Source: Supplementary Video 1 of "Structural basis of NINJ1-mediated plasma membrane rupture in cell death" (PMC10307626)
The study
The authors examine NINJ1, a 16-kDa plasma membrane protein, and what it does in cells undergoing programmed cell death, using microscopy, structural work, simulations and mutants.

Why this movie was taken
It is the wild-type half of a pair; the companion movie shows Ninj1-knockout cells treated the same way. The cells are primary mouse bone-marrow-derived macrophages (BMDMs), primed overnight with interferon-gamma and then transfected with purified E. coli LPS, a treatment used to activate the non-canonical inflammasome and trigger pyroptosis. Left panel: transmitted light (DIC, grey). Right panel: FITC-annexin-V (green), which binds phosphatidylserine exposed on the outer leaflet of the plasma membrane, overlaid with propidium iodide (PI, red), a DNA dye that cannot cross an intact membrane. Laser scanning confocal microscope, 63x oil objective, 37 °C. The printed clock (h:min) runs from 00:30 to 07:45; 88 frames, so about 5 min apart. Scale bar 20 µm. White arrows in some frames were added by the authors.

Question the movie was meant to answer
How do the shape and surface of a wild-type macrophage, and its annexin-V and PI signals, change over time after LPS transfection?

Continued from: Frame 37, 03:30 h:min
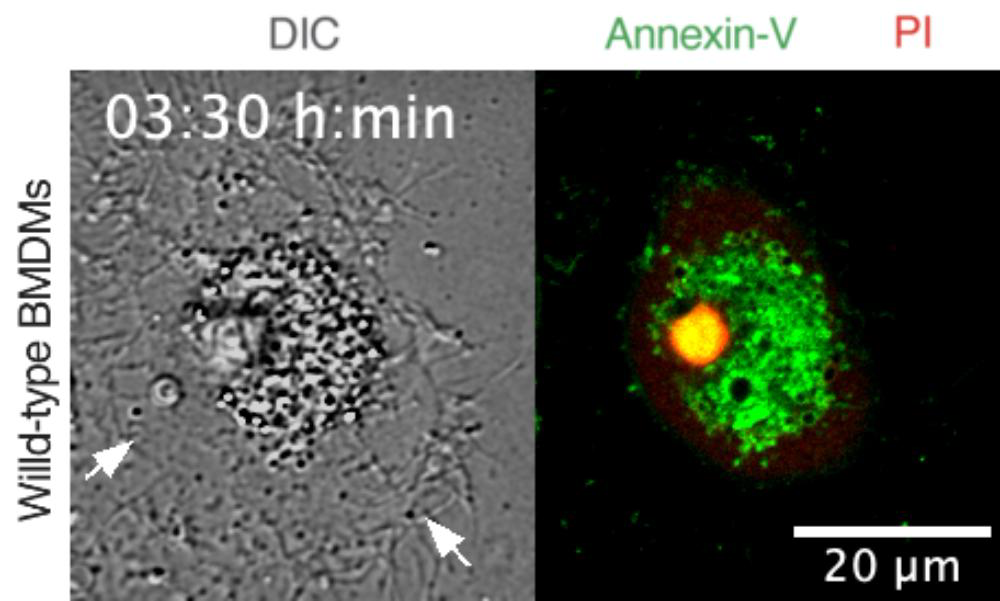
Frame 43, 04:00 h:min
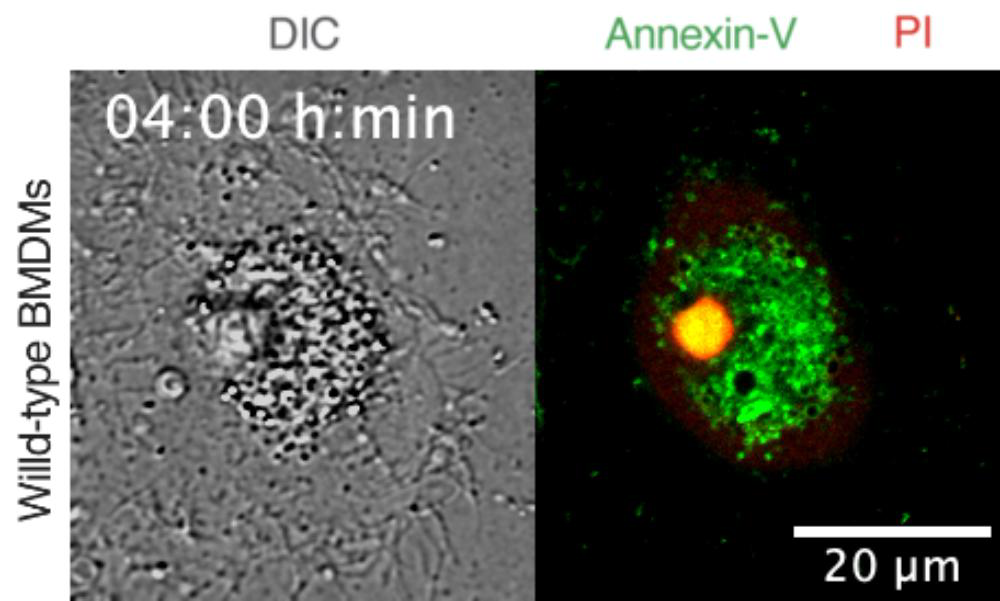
The dead macrophage changes little and persists as a permeable remnant. Relative to the organelles, the PI-haze border at its lower edge and right lobe draws in by at most about 0.3 µm over this half hour, compared with about 1 µm over the previous 25 min. Most of the pressure difference that held the balloon out has therefore probably gone, and residual cytoskeleton or attachments may now hold its shape.

The PI haze stays about as bright and still ends at the same boundary, so PI binding to the retained material, probably RNA or ribosomes, may be near equilibrium. The nucleus stays compact and does not clearly widen further, so this interval adds nothing to the suggestion of chromatin loosening. Its overlap with the annexin-V signal could be PI spill-through rather than nuclear annexin-V.

Organelle annexin-V dims further, through focus or loss of bound protein, while many vesicles remain hollow rings. No tear or DNA escape is visible, and lesion identity remains unresolved.

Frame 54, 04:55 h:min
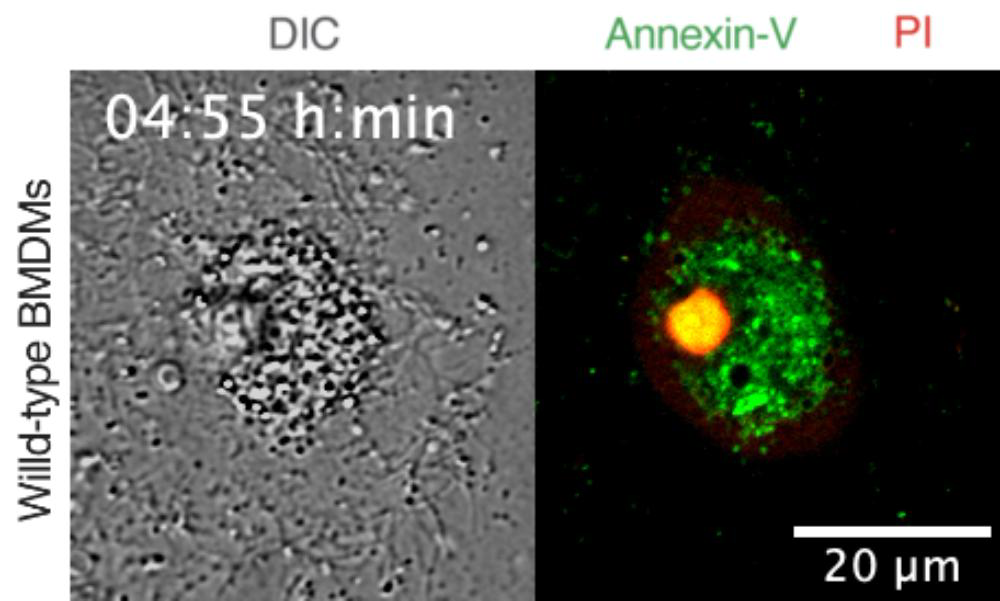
The dead macrophage remains a permeable, shape-holding remnant, and the little change still visible fits passive relaxation rather than a new step of lysis. Over these 55 min its lower edge and right lobe draw in by only about 0.5 µm relative to the organelles, near the limit of measurement. No sudden step of collapse appears, hours after PI and annexin-V entered, but with neither DIC nor annexin-V tracing the envelope any longer, its continuity cannot be judged.

The nucleus broadens gradually from about 6.2 to 6.6 µm, modestly supporting the earlier suggestion of chromatin loosening, perhaps as ions, proteases or loss of soluble nuclear proteins relax its packing. Brighter PI or a different optical section could still account for so small a gain, and no DNA is seen escaping.

The PI haze dims slightly, by about a tenth over most of the cell and a fifth in the right lobe, but ends near the same boundary. Most of the bound material, probably RNA or ribosomes, therefore remains trapped. Annexin-V on outside strands and organelles softens, and fewer vesicle rings are sharp; focus explains this as well as vesicle breakdown would. Lesion identity remains unresolved.

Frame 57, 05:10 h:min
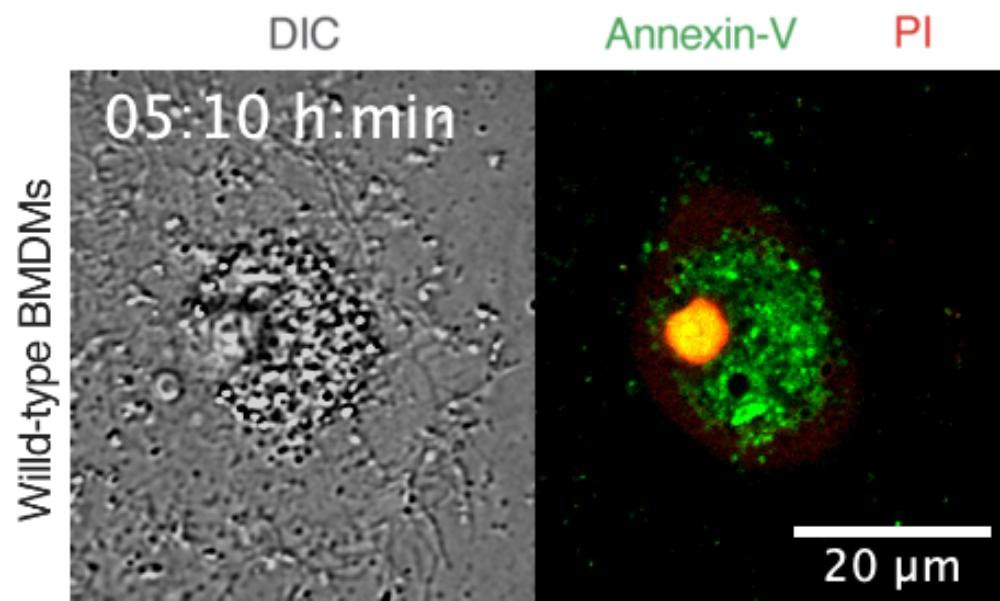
The dead macrophage has made no visible new step in these 15 min and persists as a permeable, static remnant. Nucleus, organelles, envelope boundary and outside strands all shift together by about 1 µm, which is field drift rather than cell movement. Vesicles keep the same neighbours and positions, so the granular body is probably held in a residual cytoskeletal or coagulated protein mesh, without active transport or free mixing. That mesh could also help explain why the slackened envelope has not collapsed further.

Hollow annexin-V rings are again clear along the upper organelle rim. This weakens vesicle breakdown as the reason they had softened by 04:55 and favours focus; at least these vesicles still appear to exclude the protein.

The nucleus stays near 6.5 µm, so its possible loosening has not visibly continued. The PI haze keeps its boundary, consistent with continued retention of RNA or ribosomes. Lesion identity remains unresolved.

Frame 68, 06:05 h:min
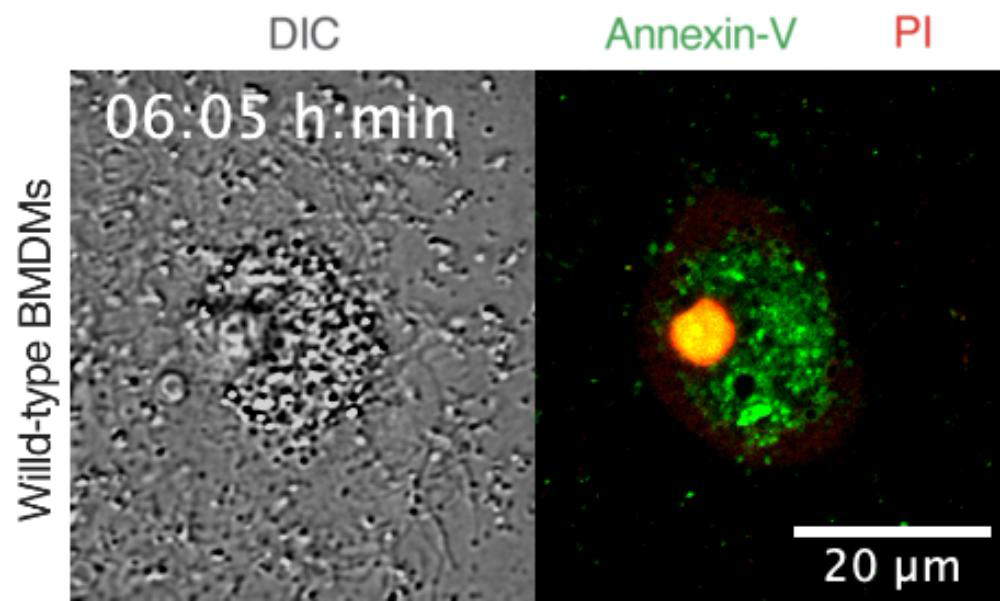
The dead macrophage remains a permeable, mostly static remnant, with no new lysis step in these 55 min. After allowing for field drift, its lower edge and right lobe draw in by at most about 0.5 µm. This fits a slack membrane resting on residual cytoskeleton or coagulated protein. Vesicles keep their neighbours and several remain hollow to annexin-V, so their membranes probably still exclude it nearly four and a half hours after PI entry.

The PI haze keeps its boundary and is at most slightly dimmer, so most of the bound material, probably RNA or ribosomes, is still retained. The nucleus gains no more than about 0.2 µm in width, too little to establish chromatin loosening, and releases no visible DNA.

More particles lie around the remnant by 06:05, including a few new annexin-V specks. These are probably drifting membrane debris from other dying cells, since none is seen leaving this one. Lesion identity remains unresolved.

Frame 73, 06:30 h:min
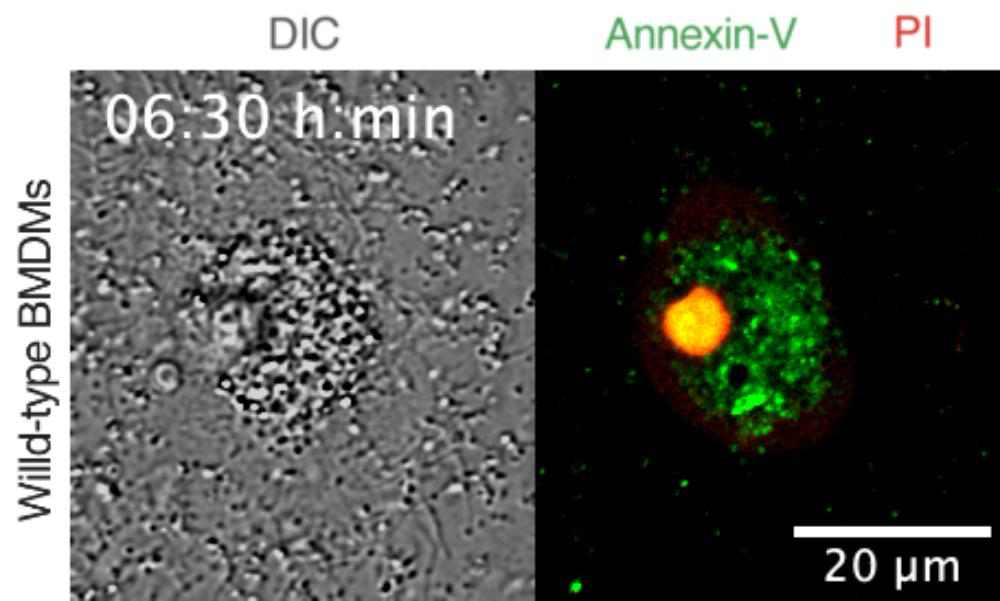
The dead macrophage shows no new step of lysis over these 25 min and persists as a permeable, inert remnant. Its nucleus, unlabelled round body, vesicles, envelope boundary and nearby debris all shift together by about 1.3 µm, which is field drift, and the boundary draws in no further relative to the organelles. The slow deflation has therefore stopped within what can be measured, probably because no pressure difference remains to relax.

The PI haze still ends at the same border, about four hours after it appeared. With annexin-V no longer tracing a membrane there, that border alone does not prove a continuous envelope: RNA or ribosomes could be held in a coagulated protein mesh as well as by a membrane with small lesions.

The nucleus neither clearly widens nor releases visible DNA, and several vesicles remain hollow to annexin-V. A bright annexin-V particle that appears well away from the cell by 06:25 is probably drifting debris.

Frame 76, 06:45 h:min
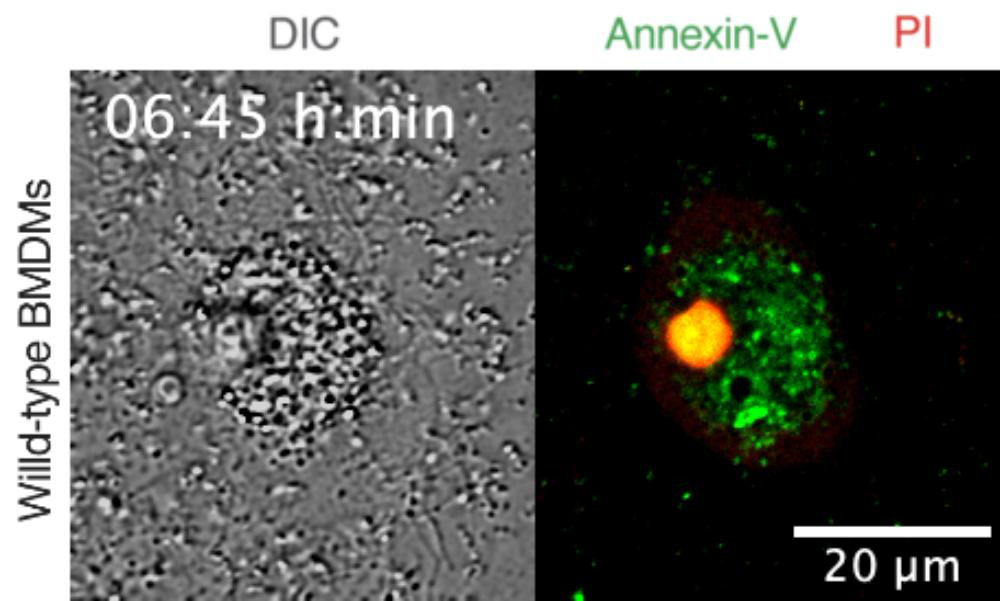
The dead macrophage takes no visible new step over these 15 min and remains a permeable, inert remnant. Its nucleus, the unlabelled round body, the vesicles, the PI-haze border and the debris outside all shift together by about 1.4 µm, which is field drift, and the border draws in no further relative to the organelles. Vesicles keep their neighbours, as expected if a residual cytoskeletal or coagulated protein mesh holds them without active transport.

The PI haze is at most slightly dimmer, too little to show loss of the bound material, probably RNA or ribosomes. The nucleus keeps its size and compact outline, with no visible DNA release, and several vesicles remain hollow to annexin-V, so their membranes probably still exclude it about five hours after PI entered.

The annexin-V particle that arrived by 06:25 now moves with the field, so this debris has probably settled on the substrate rather than continuing to drift.

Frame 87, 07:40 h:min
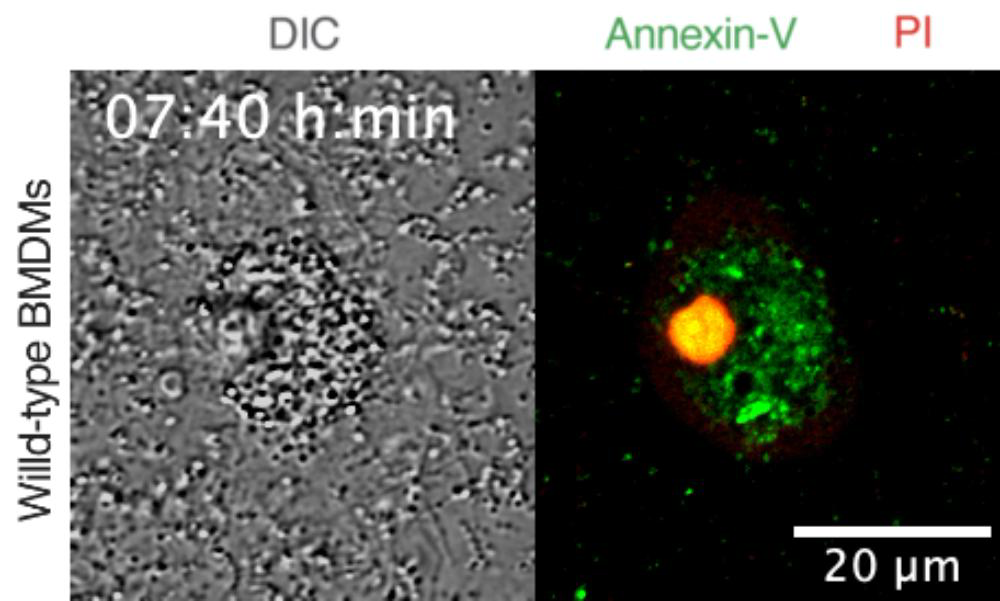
The dead macrophage remains a permeable, inert remnant six hours after PI entry, with no new lysis step in these 55 min. After allowing for field drift, the PI-haze border draws in by at most about 0.5 µm at its lower and left edges. The deflation I described as stopped may therefore continue as very slow settling, though a dimming edge would look similar.

The haze itself fades by roughly a seventh in this interval. Since about 04:00 it has lost about a third of its brightness below the organelles and more than half in the right lobe. That could reflect gradual loss or RNase digestion of the bound material (probably RNA), or simply bleaching, so retention is prolonged but not complete. The nucleus stays compact, with no visible DNA release, and its slight change in outline is too small to establish chromatin loosening. The organelles keep their arrangement and several remain hollow to annexin-V, so a residual protein mesh probably still holds them.

This wild-type cell thus lost its barrier and swelling pressure without a tear being resolved. Assigning that loss to NINJ1 requires the knockout comparison.

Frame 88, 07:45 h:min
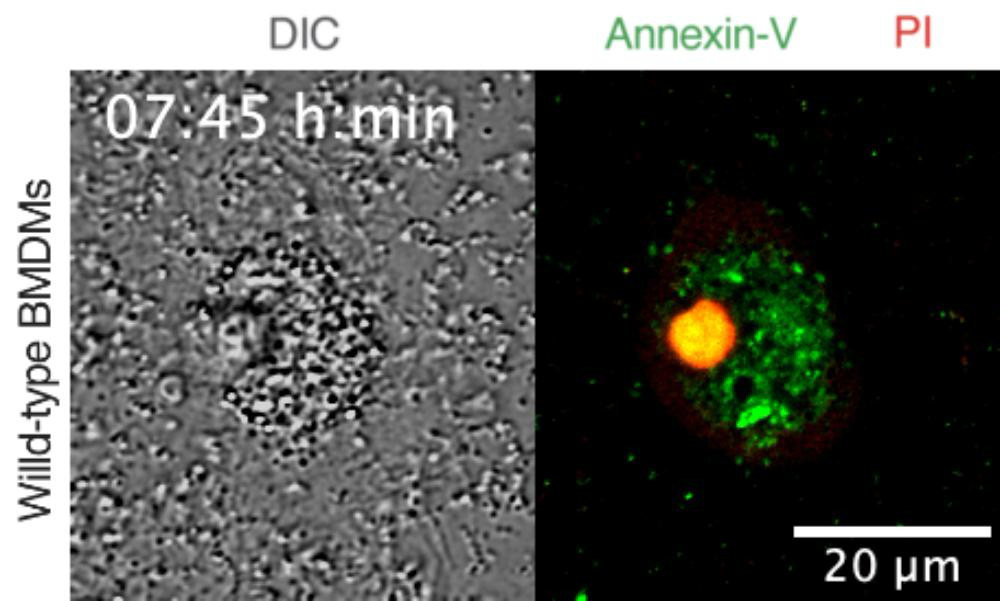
The dead macrophage takes no new step of lysis in these last 5 min and ends the movie as a permeable, inert remnant. Its nucleus, unlabelled round body, vesicles and the debris outside shift together by about 0.5 µm, which is field drift, and the organelles keep their neighbours, as expected if a residual protein mesh holds them.

The PI haze keeps its extent and is no dimmer than at 07:40, so this interval adds no support for ongoing loss of the bound material, probably RNA or ribosomes. The nucleus stays compact, with no visible DNA release, about six hours after PI entered.

Across the movie, PI entry and ballooning came within one 5-min gap, and annexin-V then outlined the envelope and reached the organelles within about 20 min. The balloon lost most of its area between about 02:05 and 03:30, then settled slowly for hours. Retained DNA and haze show that losing the barrier does not empty the cell. Whether NINJ1 made the lesions cannot be judged from the wild type alone.

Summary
Interferon-gamma priming and cytosolic LPS are known to activate caspase-11, which makes gasdermin D pores. In other work, NINJ1 then breaks the leaky membrane. At 00:30 this macrophage is spread and ruffled, excludes PI and lacks an annexin-V outline. By 01:25-01:35 its granular body contracts. By 01:40 the nucleus condenses and takes PI, and smooth blebs balloon; they merge by 01:45-01:50, when annexin-V traces the surface. From 01:55 to 02:15 annexin-V coats organelles, so the barrier now passes a protein, and calcium has probably entered.

The balloon then fails gradually. Its DIC edge fades from about 02:05 to 02:45, and its annexin-V line by about 03:30. The outline falls from about 30 by 40 µm at 02:05 to 26 by 33 at 03:05 and 23 by 29 at 05:10, with most of the area lost by 03:30. Nucleus, organelles and a PI haze remain, so lysis is incomplete emptying.

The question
The movie answers the descriptive question clearly for this one cell. The macrophage goes from spread (00:30) to contracted (01:25-01:35), then PI-positive and ballooning (01:40). It becomes annexin-V-outlined at 01:45-01:50 and internally labelled from 01:55. The balloon is sharp at 02:05, but by 03:05 its DIC edge is gone at the arrows and annexin-V is weak and diffuse; a smaller remnant remains to 07:45. PI stays nuclear, with a cytoplasmic haze from 02:20.

The companion knockout cell helps with mechanism. It also takes PI, exposes phosphatidylserine and admits annexin-V, so none of these needs NINJ1. Its balloon, however, stays inflated in DIC to 07:45. The difference is loss of the balloon, which in macrophages dying by ferroptosis also depends on NINJ1 (PMC10987646). The knockout's annexin-V line fades too, so that fading is not evidence of rupture. One cell of each type, and no resolved tear, still call for more cells and a protein-release assay such as LDH.

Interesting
1. A PI haze appears in cleared cytoplasm from 02:20, peaks around 03:30-04:00 and is still visible at 07:45, though dimmer by a third or more. The knockout shows one only briefly, at about 01:45-01:50. Ribosomes or other RNA may be held by a residual protein mesh. I am fairly confident of prolonged retention, less of identity. RNase or DNase treatment, and an RNA dye or ribosomal-protein reporter, would test this.

2. The PI-stained nuclear section widens from about 4.0 µm at 01:50 and 4.4 at 02:05 to 6.9 µm at 07:45, after the nucleus first condensed. The knockout nucleus widens proportionally less, from about 8.5 to 10 µm. Chromatin may loosen slowly through proteolysis or histone loss. Confidence is low to moderate, because brighter PI or focus could widen it. Tagged histone and lamin, measured in z-stacks with and without protease inhibitors, would separate these.

3. Many organelles remain hollow annexin-V rings for hours, so their membranes may stay sealed while the plasma membrane fails. Their annexin-V nevertheless falls by about two thirds from its 02:30 peak, whereas the knockout's barely changes. Bleaching therefore seems insufficient, leaving focus or slow loss of bound protein or membrane. Confidence is moderate; identities are unknown. Lysosomal markers, preloaded dextran and galectin-3 would show which vesicles stay intact.

